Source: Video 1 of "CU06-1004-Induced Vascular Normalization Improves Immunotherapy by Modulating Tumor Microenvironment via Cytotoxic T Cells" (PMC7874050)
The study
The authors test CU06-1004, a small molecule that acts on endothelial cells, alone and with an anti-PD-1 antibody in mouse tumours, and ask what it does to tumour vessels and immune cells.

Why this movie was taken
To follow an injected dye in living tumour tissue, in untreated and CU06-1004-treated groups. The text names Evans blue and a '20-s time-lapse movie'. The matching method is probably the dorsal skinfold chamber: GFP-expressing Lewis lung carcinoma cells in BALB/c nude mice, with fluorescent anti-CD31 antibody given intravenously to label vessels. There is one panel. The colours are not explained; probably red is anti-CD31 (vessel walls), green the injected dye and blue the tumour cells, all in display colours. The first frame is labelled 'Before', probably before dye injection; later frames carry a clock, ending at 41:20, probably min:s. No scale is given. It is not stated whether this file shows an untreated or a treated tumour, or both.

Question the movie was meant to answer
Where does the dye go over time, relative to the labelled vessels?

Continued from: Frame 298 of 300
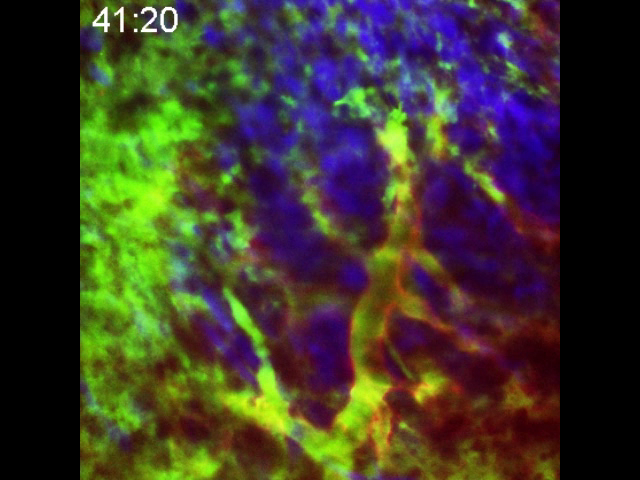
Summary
Tumour vessels deliver dye in plasma, and their endothelium decides how much escapes. Before injection, CD31-labelled walls surround lumens with no distinct dye signal. By 00:00 blood has carried dye into much of the network, by 00:20 into nearly all of it, and by 00:40 into the far-left cluster. By 03:40 dye has left the trunk's tip and other vessel ends as lacy webs around tumour cells, probably through loose endothelial junctions, and the trunk-tip web keeps gaining until about 20 minutes. Between about 08:40 and 14:20 the tissue around the left-hand vessels loads with dye. The bed then slows, but dye creeps outward: in the tissue above it, a mottled veil covers a few percent of the area at 14:20, nearly two-thirds at 24:00 and nearly nine-tenths at 38:40, and the nearby tumour margin takes up dye too. By 41:20 the bed and veil are still loaded, while the middle trunk is less than half as bright as at 14:20. Plasma dye may be falling, but drift in depth and bleaching could contribute. The nest inside the curved branch never clearly fills.

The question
The dye first fills the CD31-lined lumens (00:00 and 00:20), then crosses the vessel boundary at particular sites. Early escape is clearest around the trunk's tip and right-hand vessel end at 03:40. Later accumulation is clearest in the left-hand bed at 14:20, and spread beyond it at 19:40, 24:00 and 38:40. The lower trunk largely keeps its boundary.

The movie answers the question clearly for the general route, but only partly for amount and rate. The tissue jumps in depth at 01:40, 04:00, 06:00, 09:00, 24:20 (back at 24:40) and 33:00 (back at 33:20), and drifts slowly in between. The brightest lumens, such as the trunk's tip, are saturated, and sources outside the plane are unseen. Blurring of the left-hand vessels is part leakage and part drift, since their CD31 walls fade as well.

It cannot show a CU06-1004 effect, since the treatment is unknown. In the paper's companion movie (Video 2), the main vessels fill only between about 09:00 and 14:20 and keep sharp edges, and a veil among the tumour cells becomes clear only between about 24 and 30 minutes. The two differ in delivery and tissue as well as leakage, and neither panel names its treatment. In earlier work the same compound, then called Sac-1004, reduced Evans blue leakage in mouse tumours (PMC4058043).

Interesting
1. Vessel ends leak while the trunk's shaft retains dye. Immature junctions or sparse pericytes could explain this. I am fairly confident of the pattern, but the cause is a guess. VE-cadherin and pericyte staining of the same field, with tracers of several sizes, would test it.

2. Two early webs have different fates. The one at the trunk's tip peaks near 20 minutes and keeps about three-quarters of that signal at 41:20, whereas the one at the right-hand vessel end loses more than half after about 11:40. Local drainage, binding to matrix, continued resupply or drift in depth could cause the difference. The difference is clear, its mechanism is not. A z-stack over time, with bleaching of a patch in each web, would separate movement and resupply from focus.

3. The narrow vessel beside the curved branch carries bright dye but shows little CD31 rim. It could have thin or poorly labelled endothelium, be masked by dye, or be a channel lined partly by tumour cells. I have low confidence in any of these, especially since it brightens and fades with each depth jump. A z-stack, followed by CD31 and VE-cadherin staining after fixation, would distinguish them.

